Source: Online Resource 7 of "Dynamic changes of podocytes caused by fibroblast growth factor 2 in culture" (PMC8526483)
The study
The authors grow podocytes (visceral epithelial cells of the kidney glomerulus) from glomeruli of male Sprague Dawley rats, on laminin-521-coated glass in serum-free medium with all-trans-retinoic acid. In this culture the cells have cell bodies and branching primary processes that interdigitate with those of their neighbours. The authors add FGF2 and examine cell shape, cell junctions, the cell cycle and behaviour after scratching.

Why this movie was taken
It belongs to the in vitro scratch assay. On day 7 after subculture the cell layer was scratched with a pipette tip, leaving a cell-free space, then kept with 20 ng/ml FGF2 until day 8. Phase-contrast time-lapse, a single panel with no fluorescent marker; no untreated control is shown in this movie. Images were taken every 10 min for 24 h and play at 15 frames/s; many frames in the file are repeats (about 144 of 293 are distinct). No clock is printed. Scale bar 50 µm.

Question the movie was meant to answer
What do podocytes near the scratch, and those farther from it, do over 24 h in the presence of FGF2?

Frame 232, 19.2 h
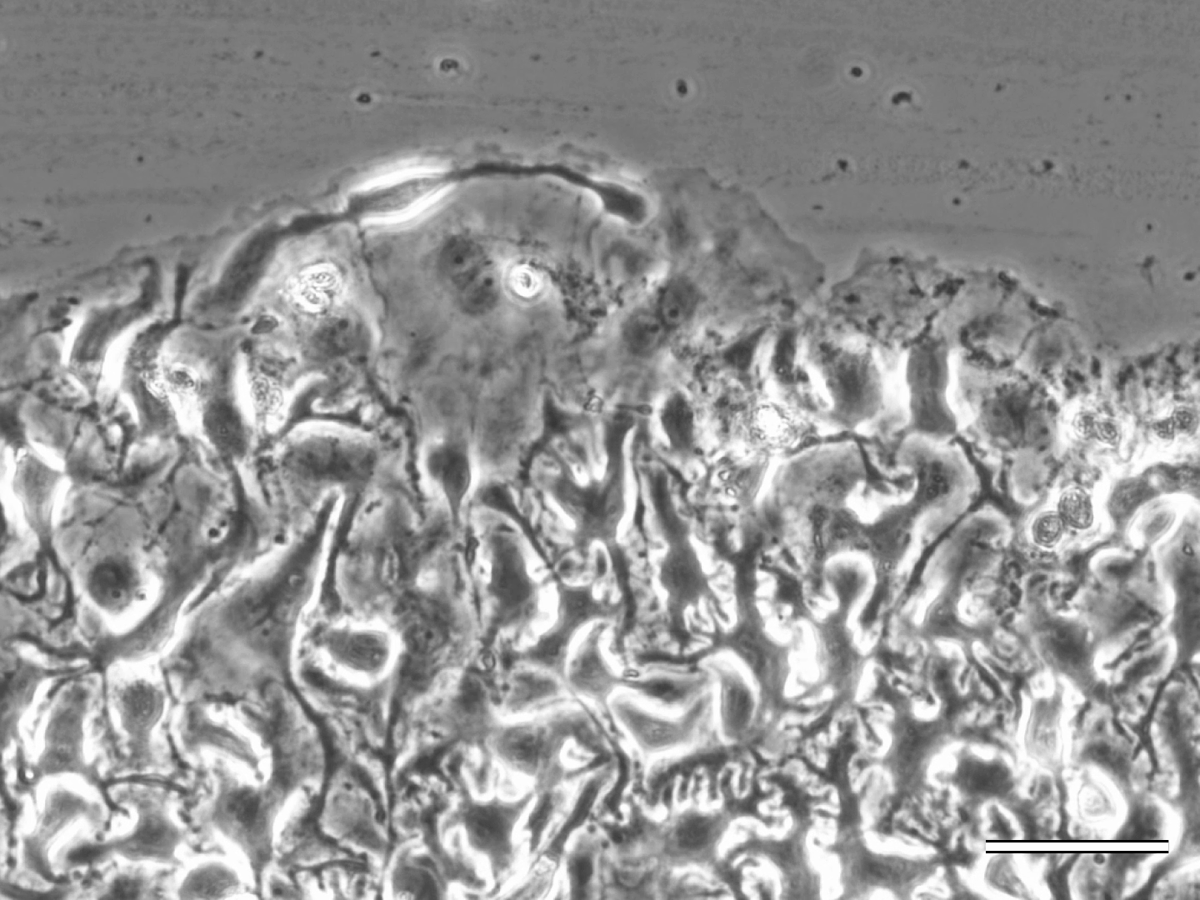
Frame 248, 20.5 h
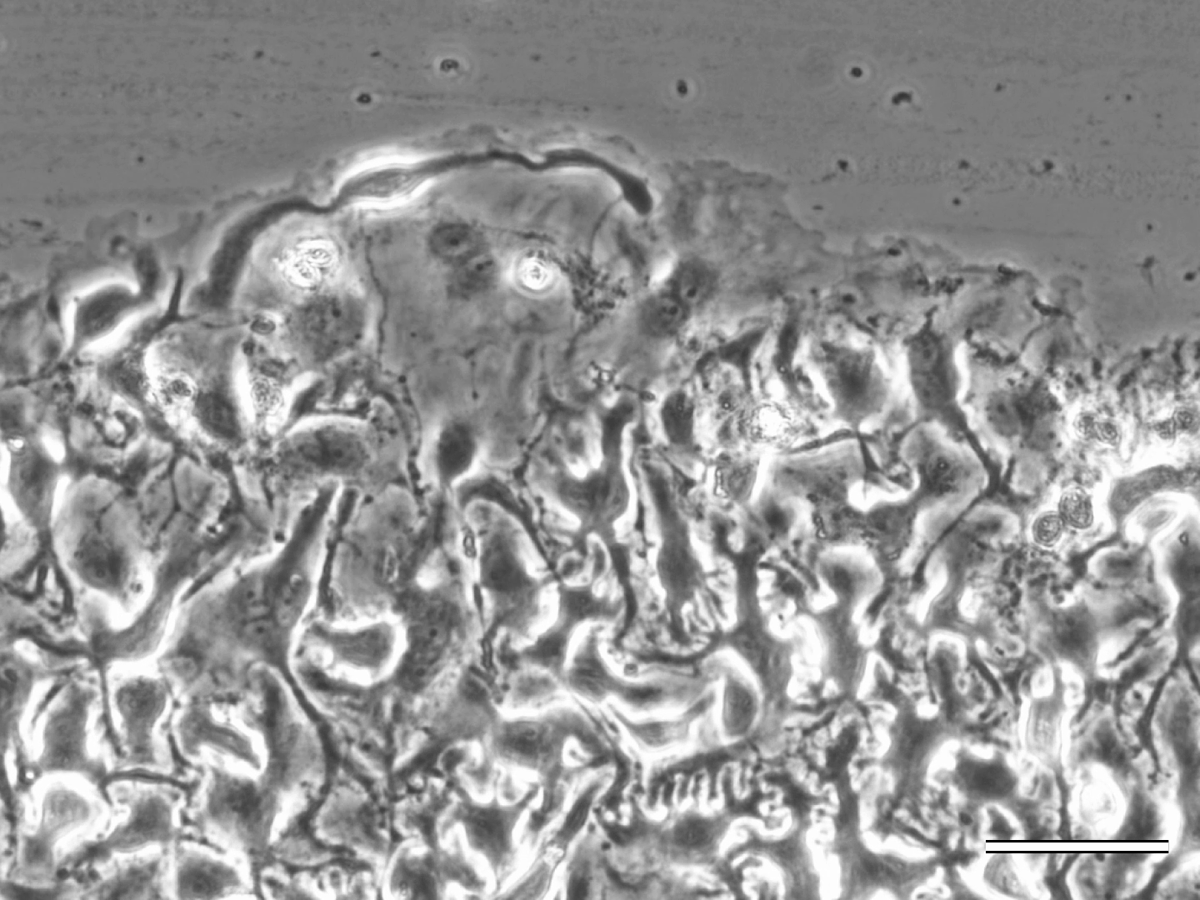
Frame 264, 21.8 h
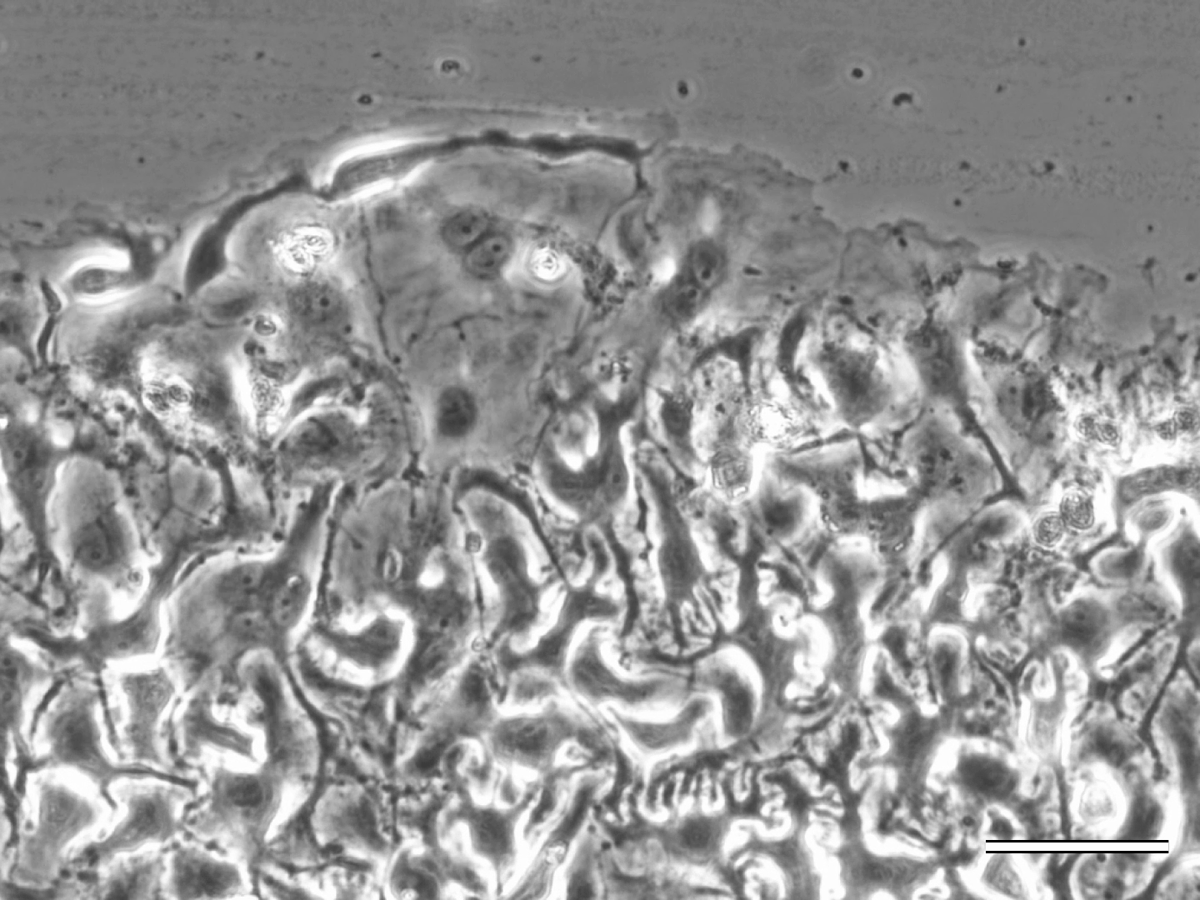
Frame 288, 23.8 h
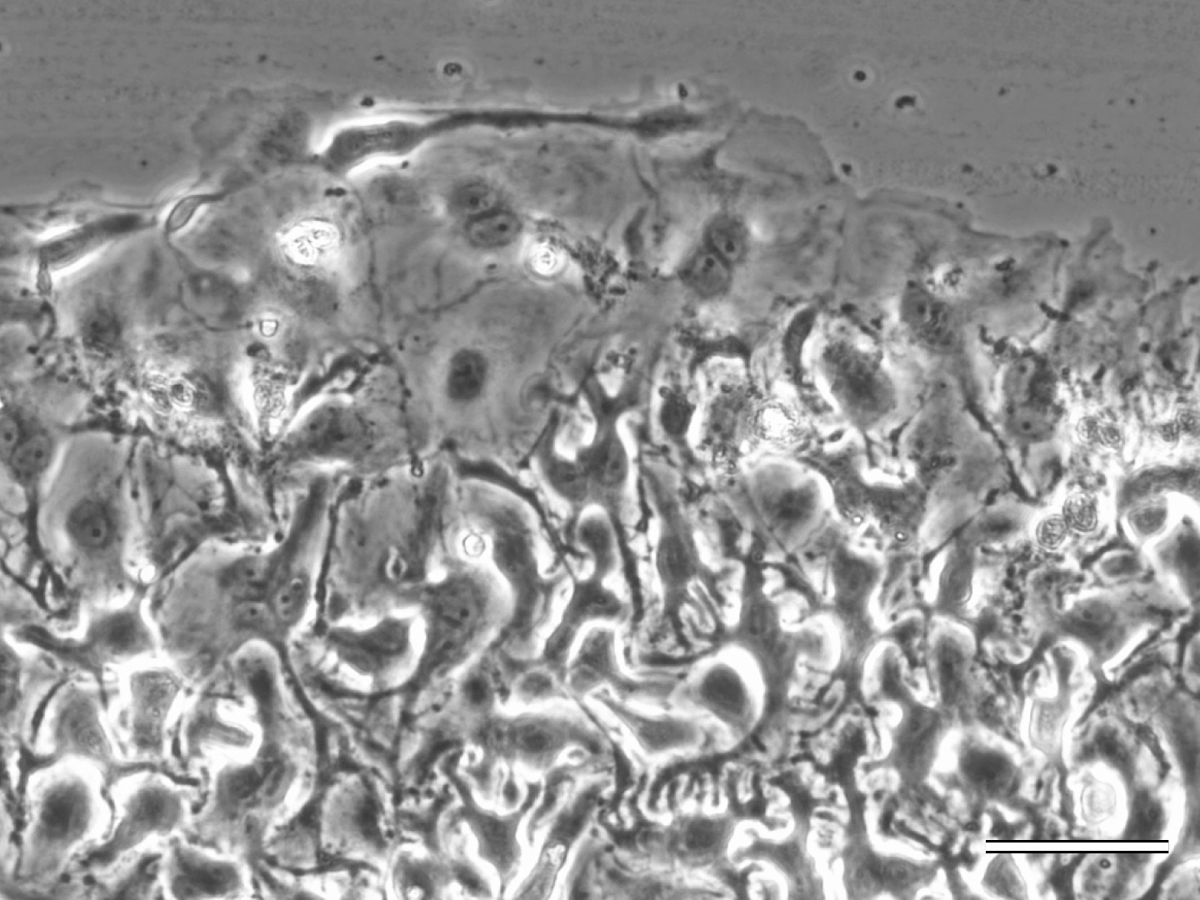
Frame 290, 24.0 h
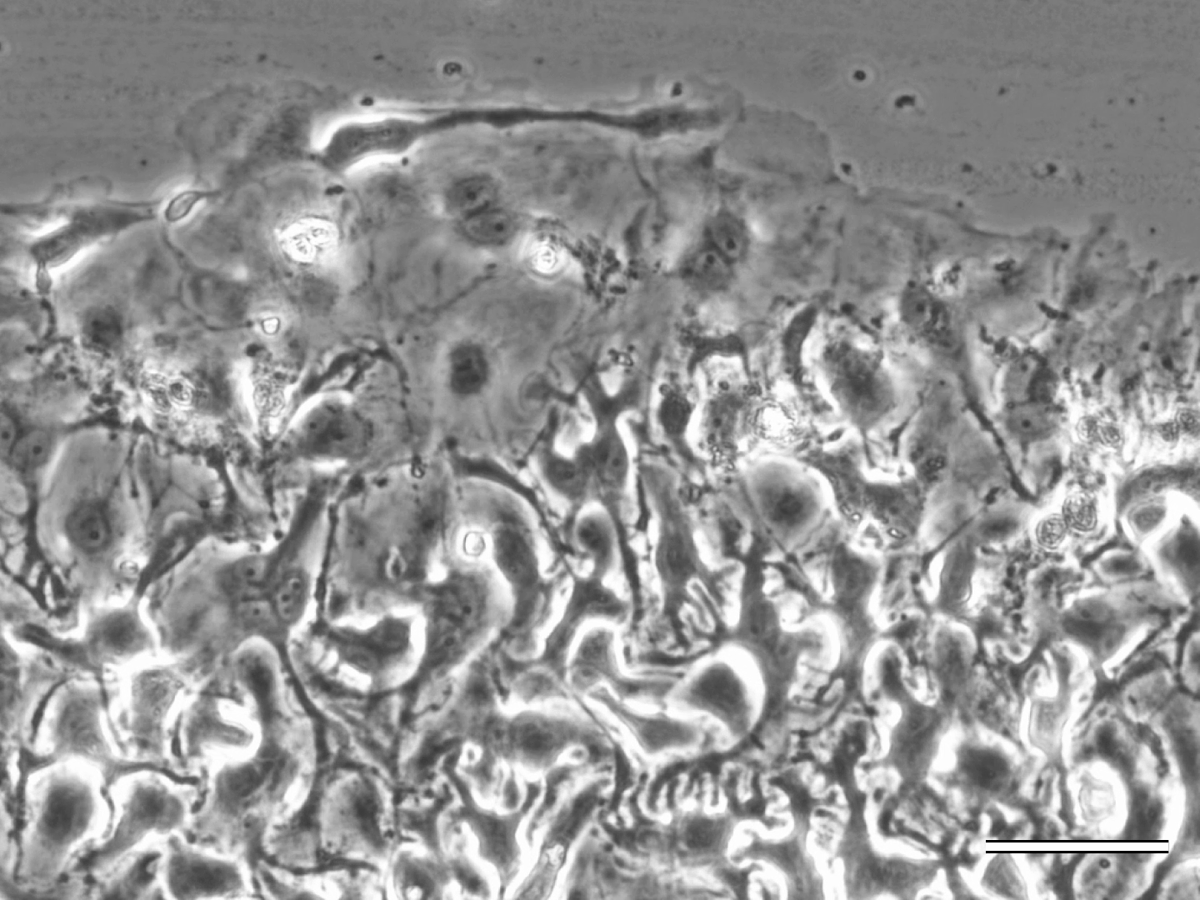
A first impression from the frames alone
A cell body slides into an already flat sheet and becomes a third nucleus there, with no new lamella seen. Seen: at 19.2-19.8 h a dark, teardrop-shaped body with a fine tail sits at the rear of the broad flat follower. By 21.8 h the tail is mostly gone, and the body has become a round, dark nucleus in pale flat cytoplasm some 10 µm or more closer to the wound. The flat area was mostly there beforehand, and I see no fan growing out of the teardrop. A fine seam becomes readable only after about 20.9 h. Inference: either this podocyte had already pushed a very thin lamella under or over its neighbour and its soma then followed quickly, or the dark body is an extra nucleus of the follower drawn in from a narrow rear process. The first would be hidden (cryptic) protrusion; the second would make the follower trinucleate. My notes called this simple spreading, which does not explain why the cytoplasm was there first.

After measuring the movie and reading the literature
Podocyte's body follows its own thin sheet
In one kidney podocyte behind a scratch, a nucleus that seems to slide into a neighbour's flat area most likely belongs to a separate cell moving up behind its own thin sheet, but phase contrast cannot show whether that sheet lay under or over the neighbour.

No test of overlap, mechanism or FGF2 dependence was possible: there is no membrane label, nuclear dye, depth information or matched control movie. What follows concerns one focal cell and two others in the same field.

A dark body slides into a flat area behind the scratch edge. Is it a third nucleus of the cell ahead, or a separate cell with a hidden sheet?

The sliding is real. From 19.2 to 21.8 h the teardrop moves 14.6 µm towards the wound and rounds into a nucleus in pale cytoplasm. Drift is below 2 µm.

Earlier frames show a separate cell from the start, a wedge beside the tail of the paired-nuclei follower with a bright cleft between them. Its forward process broadens into a club at 12.9-15.9 h. A border lies ahead of pale lobes by 17.5-18.5 h. A ridge score along it beats all seven offset controls at 18.5-18.9 h, and in 13 of 16 frames from 18.2 h on; it fades at 19.8 and 20.8 h, and nothing is detected before 18 h. The first reader's late seam reflects that fading. A third nucleus is therefore unlikely.

The sheet was not waiting motionless. The border advanced about 13 µm between 19.2 and 21.8 h, nearly as far as the nucleus, which clearly gained on it only afterwards. That catching-up is 1 of 3 followed cells. In the paired-nuclei cell a fan is visible ahead, but front and nuclei moved in parallel from 3.9 to 9.9 h; a cell at the left also kept a roughly constant gap.

Whether the sheet was hidden is open. No front is traceable on the left half at 16-17.5 h. In 2 of 3 cells a thin strand, probably a neighbour's retracting process, lies inside the advancing outline and then withdraws. Overlap would give this; so would a sheet flowing along both sides of the strand and filling the slit.

The paper reports three to five migrating rows and hypertrophy, not this sequence; its scratch figure shows the same flat end state with and without FGF2. The nearest known work opened, on MDCK cells, treats protrusion beneath the cell in front as established. What would be new is a podocyte example, not shown here. Limited title-and-abstract searches found none. Three unscratched movies showed no clear match in stills. Two-colour mosaic labelling with confocal sections would decide it.

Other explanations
1. Extra nucleus of the follower (trinucleate): about 5%. For: flat, continuous-looking area at 19-20 h and a weak seam then. Against: separate outline from 0.1 h; border present at 18.5 h and at 21-23 h.

2. Sheet hidden under or over the neighbour (a version of the best account): about 35%. For: no front seen at 16-17.5 h; a strand lies inside the advancing outline and then withdraws, in 2 of 3 followed cells (focal cell; left cell at 20.0-21.5 h, where the strand reaches the edge of the nucleus). Against: a sheet can flow along both sides of a strand attached in front and fill the slit as it withdraws, with no overlap. Phase contrast cannot separate these.

3. Third neighbour supplies the right lobe: about 12%. Its origin is unclear at 16.5-17.5 h; against it, by 22 h no border separates it from the teardrop cell.

4. Cell fusion: about 2%; a border remains (second-ranked at 23.8 h).

5. Artefact: under 2%; drift small, motion smooth across distinct frames.

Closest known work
PMC8784505 (opened, passages), nearest: MDCK cells; names 'cryptic lamellipodia', protrusions beneath the cell in front, as a known feature of collective epithelial migration, and quantifies overlap in mixed two-colour cells. Same: follower protruding at a neighbour's rear. Differs: overlap measured there, not here; different cell type. Left as new here: only a possible podocyte example, n = 1.
PMC8526483 (opened, source): same movie; multi-row migration, not this sequence.
PMC5333633 (opened, passages): podocytes stationary in zebrafish larvae; cautions against carrying culture migration over to the animal.
PMC3237483, PMC3360763 (not opened, search abstracts): podocyte lamellipodia and migration in vitro.

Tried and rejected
Phase-correlation drift at late frames, replaced by debris matching. First seam search: window clipped the seam, control invalid; replaced by checks. Fixed-row club width: noisy. Focal nucleus tracking before about 18.5 h: nucleus not distinct from the process. Paired-nuclei front at 1.9-2.9 h: locked on debris; the 10.9 h front value is doubtful for the same reason. Left-cell tracking at 17.4 h: outlier. My earlier claim that the paired-nuclei cell repeats 'fan first, nuclei later' as a measured result is withdrawn: the fan is visible by eye but the gap did not close to 9.9 h. Right-hand region: a flattening cell near x 790 late, not analysed.

